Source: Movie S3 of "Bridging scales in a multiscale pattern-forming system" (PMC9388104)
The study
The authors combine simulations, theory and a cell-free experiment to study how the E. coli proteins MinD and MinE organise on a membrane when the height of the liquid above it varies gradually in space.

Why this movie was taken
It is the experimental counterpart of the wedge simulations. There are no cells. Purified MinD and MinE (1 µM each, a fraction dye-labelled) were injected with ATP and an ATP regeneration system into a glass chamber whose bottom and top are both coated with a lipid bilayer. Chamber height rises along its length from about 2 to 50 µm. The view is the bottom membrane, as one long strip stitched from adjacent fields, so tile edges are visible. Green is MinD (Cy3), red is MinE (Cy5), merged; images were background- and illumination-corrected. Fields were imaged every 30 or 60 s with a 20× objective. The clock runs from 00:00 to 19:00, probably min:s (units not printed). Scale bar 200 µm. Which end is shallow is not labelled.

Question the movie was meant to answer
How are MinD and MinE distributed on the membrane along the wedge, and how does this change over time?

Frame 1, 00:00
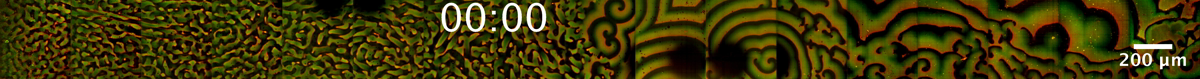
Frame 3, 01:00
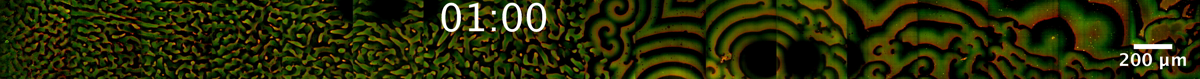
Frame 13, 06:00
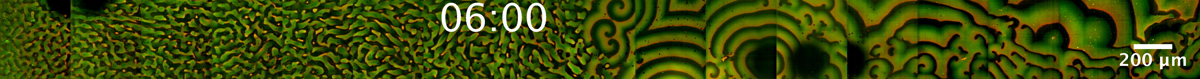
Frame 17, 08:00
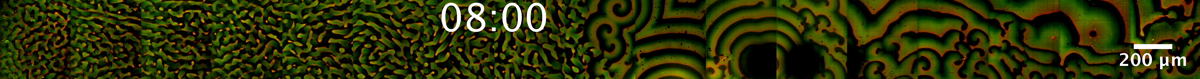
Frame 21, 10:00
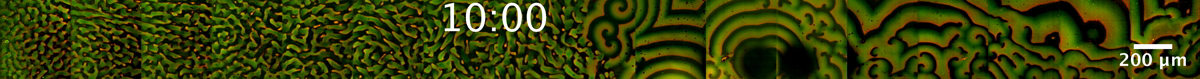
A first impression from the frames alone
Hooked, broken waves spread sideways into smooth arcs, across the direction of the height gradient. Seen: at the start, long smooth bands occupy the upper part of this region and hooks or free ends lie mostly in the lower part. By about 50-79 min, hooks and short arcs fill much of the width and few long bands remain. Inference: shorter-period spirals formed at free wave ends could displace slower target-like waves. The asymmetry is transverse, so height along the wedge does not obviously explain it. A sideways tilt, poorer membrane on one side or a transverse wave instability are alternatives.

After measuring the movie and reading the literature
Faster Min waves slowly take over slower ones
In one stretch of a wedge-shaped chamber, closely spaced Min protein waves advance from one long side and replace broader, slower waves over about an hour; the new waves are mostly still smooth there, while broken, hooked waves increase mainly in a neighbouring stretch.

MinD and MinE form waves on a membrane. In the deep part of this wedge, the strip starts with broad smooth waves above and many hooked, broken waves below. The reader thought hooks spread upward and displaced the smooth waves because they repeat faster.

Three tests are missing: height across the strip, the membrane channel, and imaging fast enough to fix absolute periods. One test narrowed the claim. Hooks increase overall, from 48 to 72 per image, and move up about 35 µm on average, but clearly reach the upper half in only 4 of 10 blocks. On the right, where broad waves give way most clearly, the replacements are narrower smooth waves, and the upper half stays almost free of hooks. Hooks arise inside the field as well as entering from below.

The frequency explanation holds best on the right. Waves below repeat at a sampled 4.4 min, those above at 6.1. A boundary advances at about 3.8 µm/min, clearly in 8 of 10 columns. As it passes, 617 of 644 positions speed up, against 650 of 1174 controls not yet passed, whose median change is near zero. These positions are correlated, and the boundary is defined by wavelength, so the count describes the takeover more than it proves a cause. The boundary was slower than phase continuity predicts at 5 of 8 times. MinE trails MinD, so travel direction is not reversed by slow sampling, though absolute periods remain uncertain.

On the left the explanation is weak. The period gap is small and gone or reversed at the end, while hooks still increase in some blocks. Wave instability or drift may explain that part.

Movie S6 shows waves entering an oscillating region from the lower edge. Their literal periods contradict the rule, but wave shape and apparent motion disagree, pointing to aliasing; corrected, the invaders are faster. This is inference. S5 was not testable and S7 shows no clear case. In simulation S1, with uniform height across the strip, I saw no one-sided advance, which leaves a tilt or edge effect open as the reason one side is faster.

The paper plots a centre-line kymograph, averages over the transverse direction, and already notes homogeneous oscillations becoming travelling waves. The nearest opened paper, PMC8175580, describes the same pattern types in flat chambers. What remains new is one measured sideways takeover and a probable second, a Min example of the established rule that faster wave sources win territory.

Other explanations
1. Sideways height tilt or chamber-edge effect making the lower side faster: about 40% as a contributor. For: sampled period grows along the wedge (3.7 to over 6 min); S3 and S6 are both invaded from the lower edge; S1, with no sideways height change, shows no one-sided advance. Against as sole cause: frequency at fixed positions changes on front passage. Transverse height is not given.
2. Transverse wave instability or defect turbulence making hooks on the left: about 40%. For: interior births and deaths throughout; no lasting period gap on the left; defect turbulence described at 25 µm height. No specific test was possible.
3. Hooks drifting or entering from below: about 25% as the main cause of the hook increase. For: 18 bottom-edge births against 10 deaths, upward drift. Against: 50 interior births against 38 deaths.
4. Poor membrane pinning wave ends: about 15%. Specks and a bright blemish are visible; the membrane channel is not supplied.
5. Contrast, refocus or compression artefact: about 5%. Phase results agree in both channels, and the front crosses steadily through the 38-39 min refocus.
6. Whole-sample ageing: real on the lower side (4.4 to 5.0 min), but unpassed upper positions hardly changed in median and passed ones went the opposite way.

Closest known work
Nearest opened: PMC8175580 (passages). Same: 1 µM MinD and MinE in flat chambers of set height, with homogeneous oscillations, phase waves, spirals, multistability, intermittency and defect turbulence at 25 µm. Differs: no moving boundary between wave regions of different frequency in the passages read. What is left as new is one measured sideways boundary in S3, plus a probable second in S6.
Source PMC9388104 (opened): conversion of homogeneous oscillations to travelling waves is already shown in Fig. S3.
Abstracts or openings only: PMC5217063 (Min spirals and waves in confined chambers); PMC2699541, PMC4643012, PMC6408547 (Dictyostelium spirals and targets).
Established knowledge, not tested by reading: a higher-frequency source takes territory from a slower one in excitable and oscillatory media. Searches 24-26, 29-31 and 34 found no Min paper reporting this, but cover only titles and abstracts of open papers.

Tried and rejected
Tile-seam phase jumps to fix absolute period: too noisy in S3 and S6. Skeleton end points: weak, not monotonic. Literal S6 periods: rejected because wave shape and apparent motion disagree. Takeover as the general cause of the hook increase: narrowed after block counts. Frames after 73 min left out for illumination changes; duplicates removed. S1 was judged by eye only.

